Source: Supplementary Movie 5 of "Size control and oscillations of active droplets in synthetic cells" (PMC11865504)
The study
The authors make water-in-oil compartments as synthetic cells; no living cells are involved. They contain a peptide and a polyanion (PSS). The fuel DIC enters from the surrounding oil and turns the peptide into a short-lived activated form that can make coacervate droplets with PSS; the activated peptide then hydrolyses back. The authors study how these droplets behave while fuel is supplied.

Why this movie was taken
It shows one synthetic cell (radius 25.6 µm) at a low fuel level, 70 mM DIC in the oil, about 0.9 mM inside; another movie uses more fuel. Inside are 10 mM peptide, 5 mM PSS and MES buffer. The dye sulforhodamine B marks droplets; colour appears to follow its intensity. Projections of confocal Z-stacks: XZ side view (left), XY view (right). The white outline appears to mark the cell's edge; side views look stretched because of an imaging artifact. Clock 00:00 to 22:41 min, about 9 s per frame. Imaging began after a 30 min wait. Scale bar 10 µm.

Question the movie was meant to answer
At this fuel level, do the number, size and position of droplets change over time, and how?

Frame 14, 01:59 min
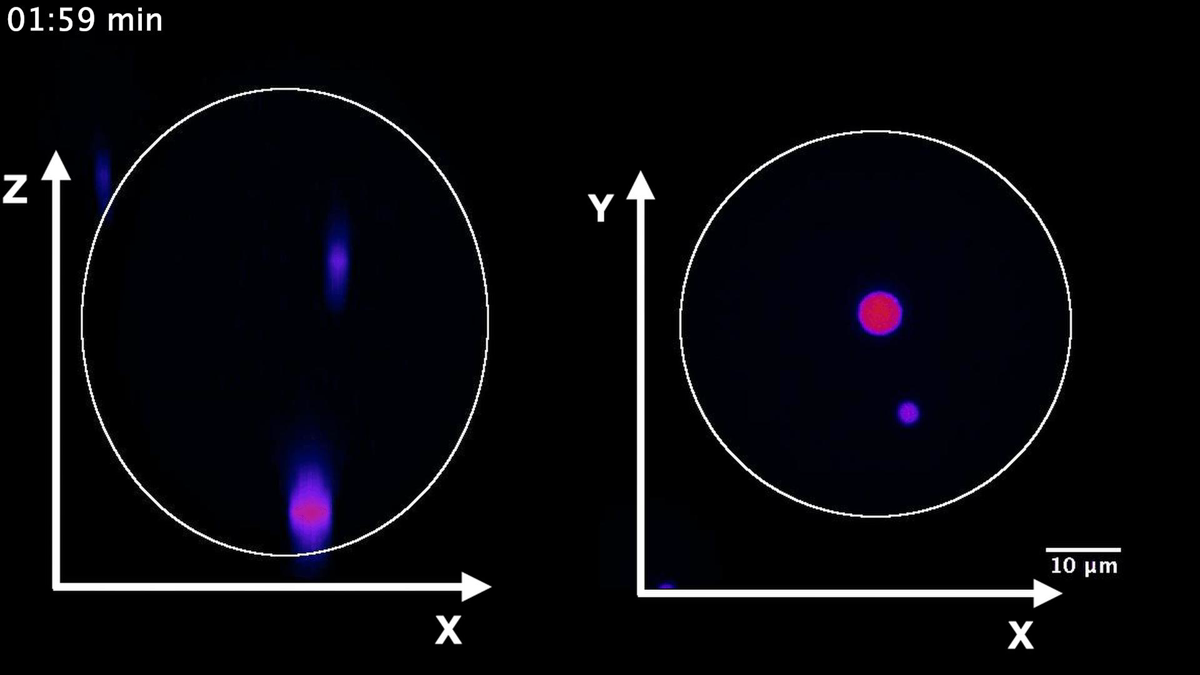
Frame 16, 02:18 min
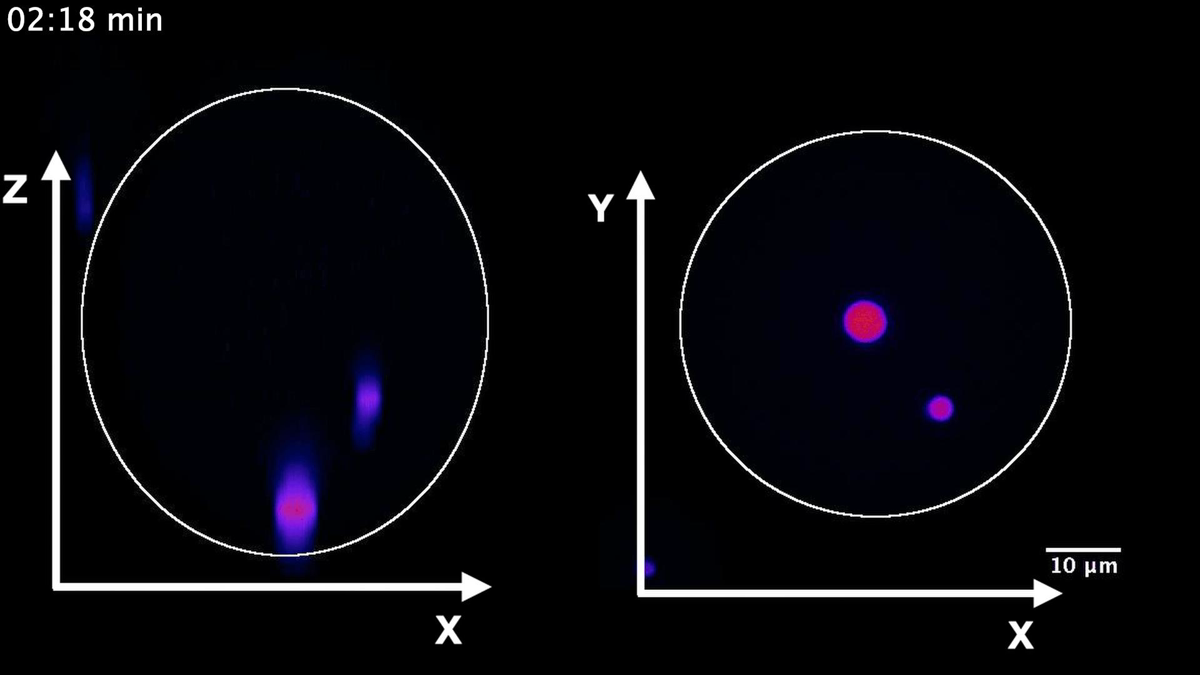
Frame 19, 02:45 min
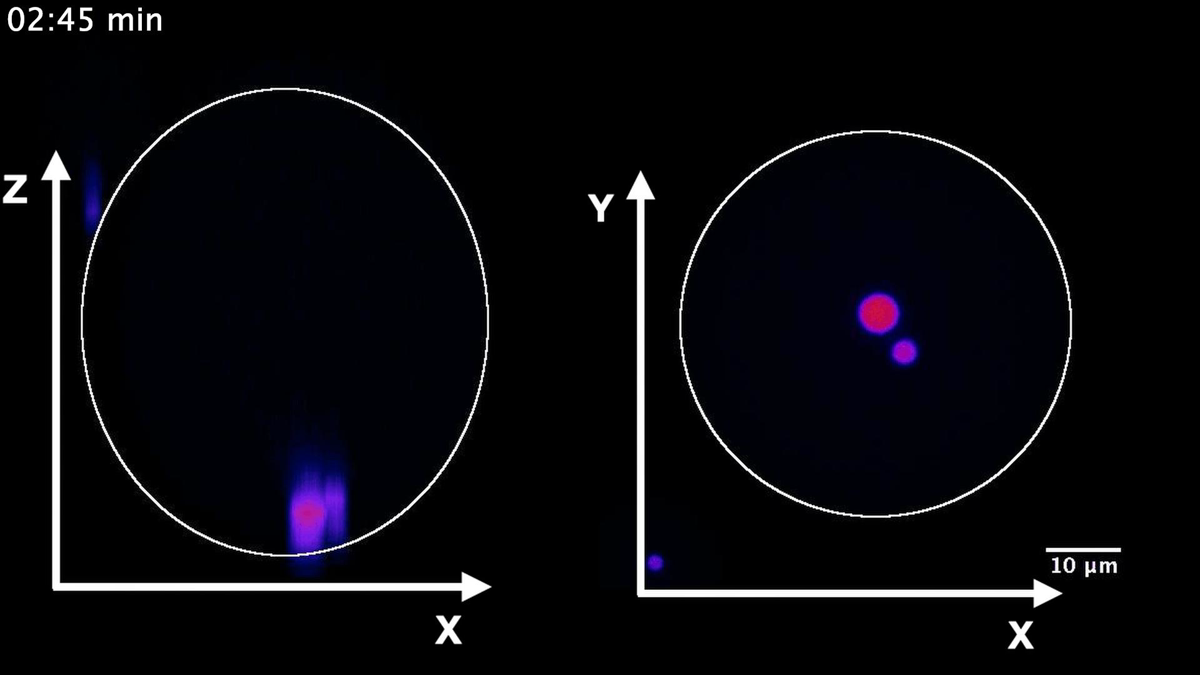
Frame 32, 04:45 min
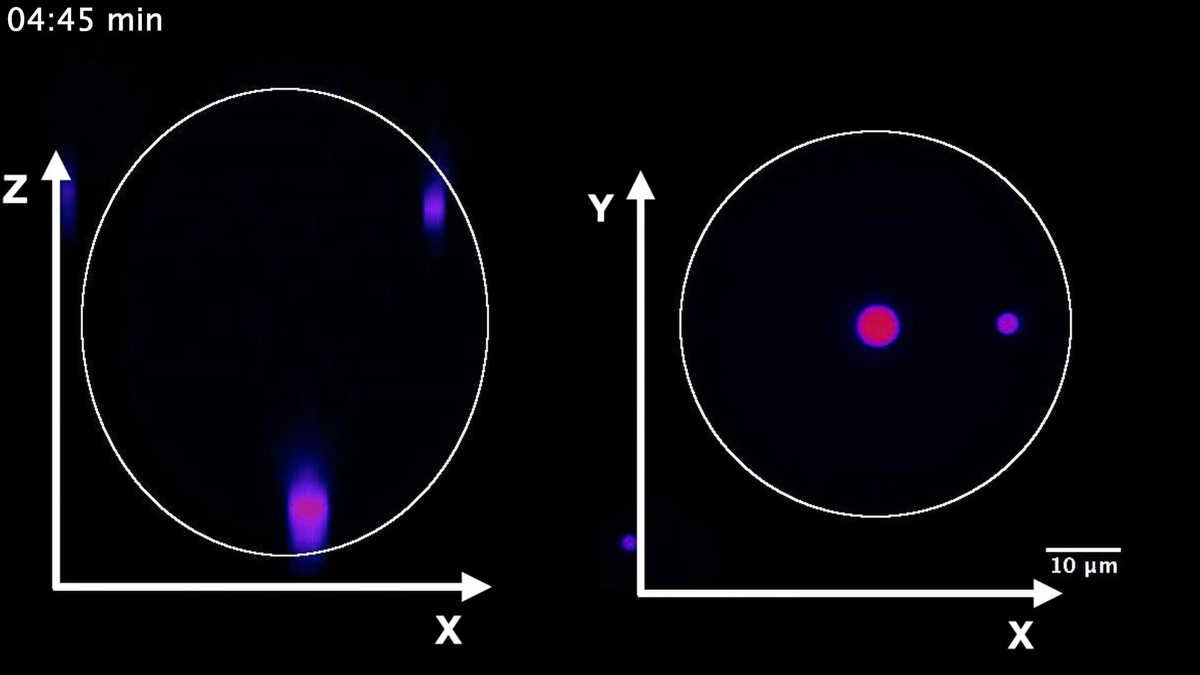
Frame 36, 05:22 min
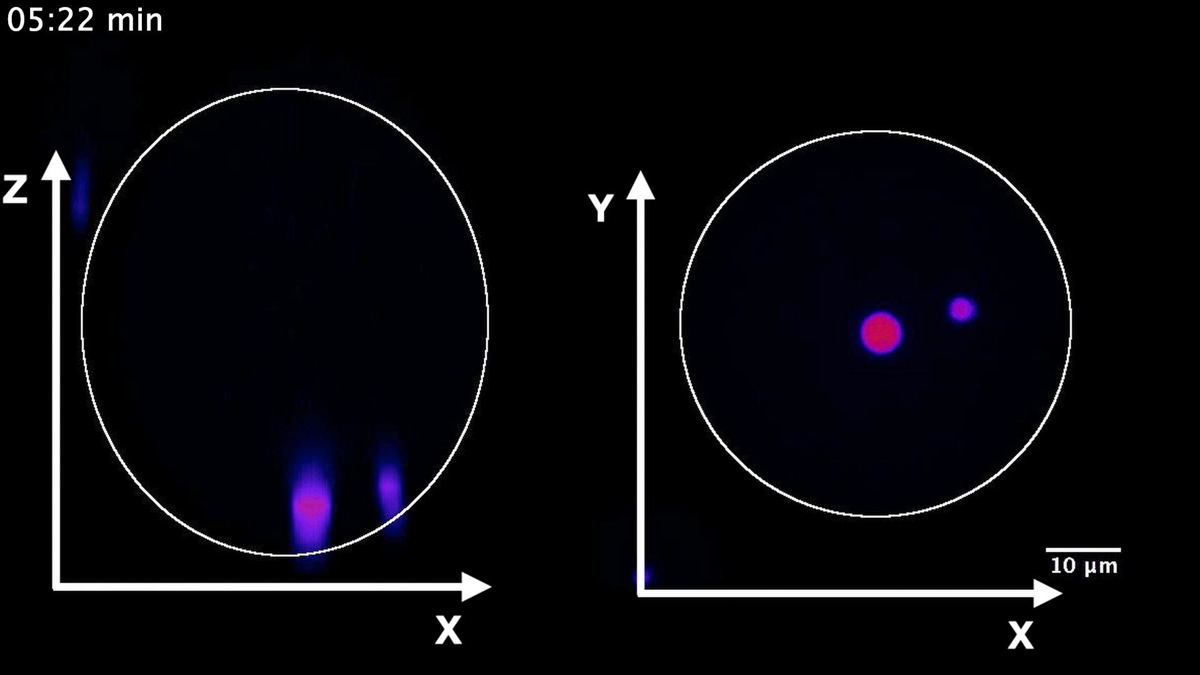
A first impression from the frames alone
A second coacervate seems to block further births: new droplets appear only when the cell holds a single droplet. Frames and notes: six births (about 01:32, 04:17, 07:49, 11:20, 14:24, 18:42) and six fusions (by 03:31, 06:26, 09:39, 13:38, 17:47, 19:56). The cell spent about 13 min with two droplets and no birth, and about 10 min with one droplet and six births. If births were random at the one-droplet rate (about one per 100 s), roughly eight would be expected in the two-droplet time, so zero is unlikely to be chance. The shortest wait from fusion to birth is about 45 s, which hints at a recovery time. Inference: a second absorber keeps activated peptide below the nucleation threshold throughout the cell, and fusion removes that absorber. Fusion would then be part of a relaxation oscillator. The striking part is that a droplet about 3.5 µm wide, even when parked on the floor beside the old one, would silence the roof of a cell about 51 µm wide. Droplet number would then be sensed across the whole cell.

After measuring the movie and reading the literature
No third droplet forms while two exist
In one weakly fuelled synthetic cell the droplet count only switches between one and two, as the authors already plot, and the timing does not show that a second droplet blocks births or that merging releases them.

Two needed tests could not be run: preventing fusion at this fuel level, and measuring activated peptide. Two were run and did not support the strong claim. So the pattern stands, its cause does not.

In one cell, over six rounds, the droplet count is one or two in all 149 frames. Six of six births occur with one droplet present and none in the 12.3 min with two. A search for faint third droplets found none, and pasted newborns were recovered in 230 of 240 trials.

The first reader tested this against random births. Births here are closer to periodic, 17-27 frames apart, with fusion 8-21 frames after birth. Pairing such intervals at random gives no overlap 71% of the time, so the pattern cannot by itself show that a second droplet blocks births. Nor does fusion look like the start of a fixed recovery: five waits of 46-101 s were followed by more than 165 s without a birth. At higher fuel, births continue in waves with at least ten separate spots always present. That is a different condition and does not refute the claim at low fuel.

There is some sign of a shared supply. The bottom droplet shrinks faster after birth than before in six of six rounds, and in the five rounds a second pass could test, at four thresholds. The paper's constants give a diffusion length of about 158 µm (my estimate), wider than the cell. But the exchange is not a simple handover. Soon after birth the newborn holds more than the old droplet has lost in six of six rounds, the final balance shifts with threshold, and the old droplet also shrinks in most one-droplet stages. Those points fit the paper's account, in which material builds up before nucleation.

The paper already states that the number oscillates between one and two and that growing droplets suppress further nucleation, locally, and plots the count in Supplementary Fig. 15A. The general scheme is known from gas evolution oscillators. What is left is small: whether fusion is the release, and whether the newborn draws on a pool shared with the old droplet. Several cells at this fuel, with volumes aligned to birth and fusion delayed, would decide. I score it low: true as seen, already plotted, and over-read as to cause.

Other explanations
1. Regular cycle with no causal role for the count (about 25% as the whole story). The reader's null of random births gives 7.0 expected and p about 0.001 (0.010 conditioned on six births), but intervals of 17-27 frames with fusion 8-21 frames after birth give no overlap anyway in 71% of pairings. Longer two-droplet stages go with shorter waits (rho -0.64 with the unfinished wait ranked longest, one-sided exact p 0.10; rho -0.36 in the five complete waits), weakly favouring a clock that starts before fusion.

2. The paper's order: the large fused droplet expels peptide, which is reactivated at the roof and nucleates (about 35% as main trigger). For: the bottom droplet also shrinks in most one-droplet stages (negative slope in 6 of 7 at threshold 90, two of them -7.9 and -16.8 µm³/min), and newborns draw on material that the old droplet has not just lost. Against: shrinkage is faster after birth than before.

3. Suppression only near the growing droplet, as the paper words it. It does not by itself explain silence while the second droplet sat on the floor (frames 102-116), but build-up time could.

4. Missed third droplet (under 5%): spike-in test.

5. Bleaching or falling fuel: brightness and total volume (108 to 93 µm³) drift down. It may explain the long last wait, not the count.

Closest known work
PMC11865504 (source, opened): same movie, same one-two count, stated suppression of nucleation by growing droplets. It calls the suppression local and times the lag from sinking.

PMC11832062 (opened at passages), a review of gas evolution oscillators: steady supply, nucleation at a threshold, growth depleting the solution, quiescence until supersaturation returns. Same logic; there many bubbles rise and leave, here one droplet sinks and fuses.

PMC10582082 and PMC8217494 (not opened; search openings only) concern active droplets; nothing on birth gating in the part shown.

What is left as new: only the untested idea that fusion is the release, and the birth-aligned shrinkage in one cell.

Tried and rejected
Random-birth null: wrong for a near-periodic process. Fixed recovery after fusion: waits run from 46 to over 165 s. Summed radius or total volume as sole trigger: after the last fusion both (2.85 µm, 97 µm³) matched the values before the sixth birth, with no new birth. My own earlier statement that the old droplet is level before each birth: too strong, as round 2 fell at -10.6 µm³/min before birth. My earlier equal loss and gain: threshold-dependent. A first residual search was swamped by the white outline and replaced by background subtraction with spike-ins. In Movie 1 touching droplets merge in projection, so its count is a lower bound.

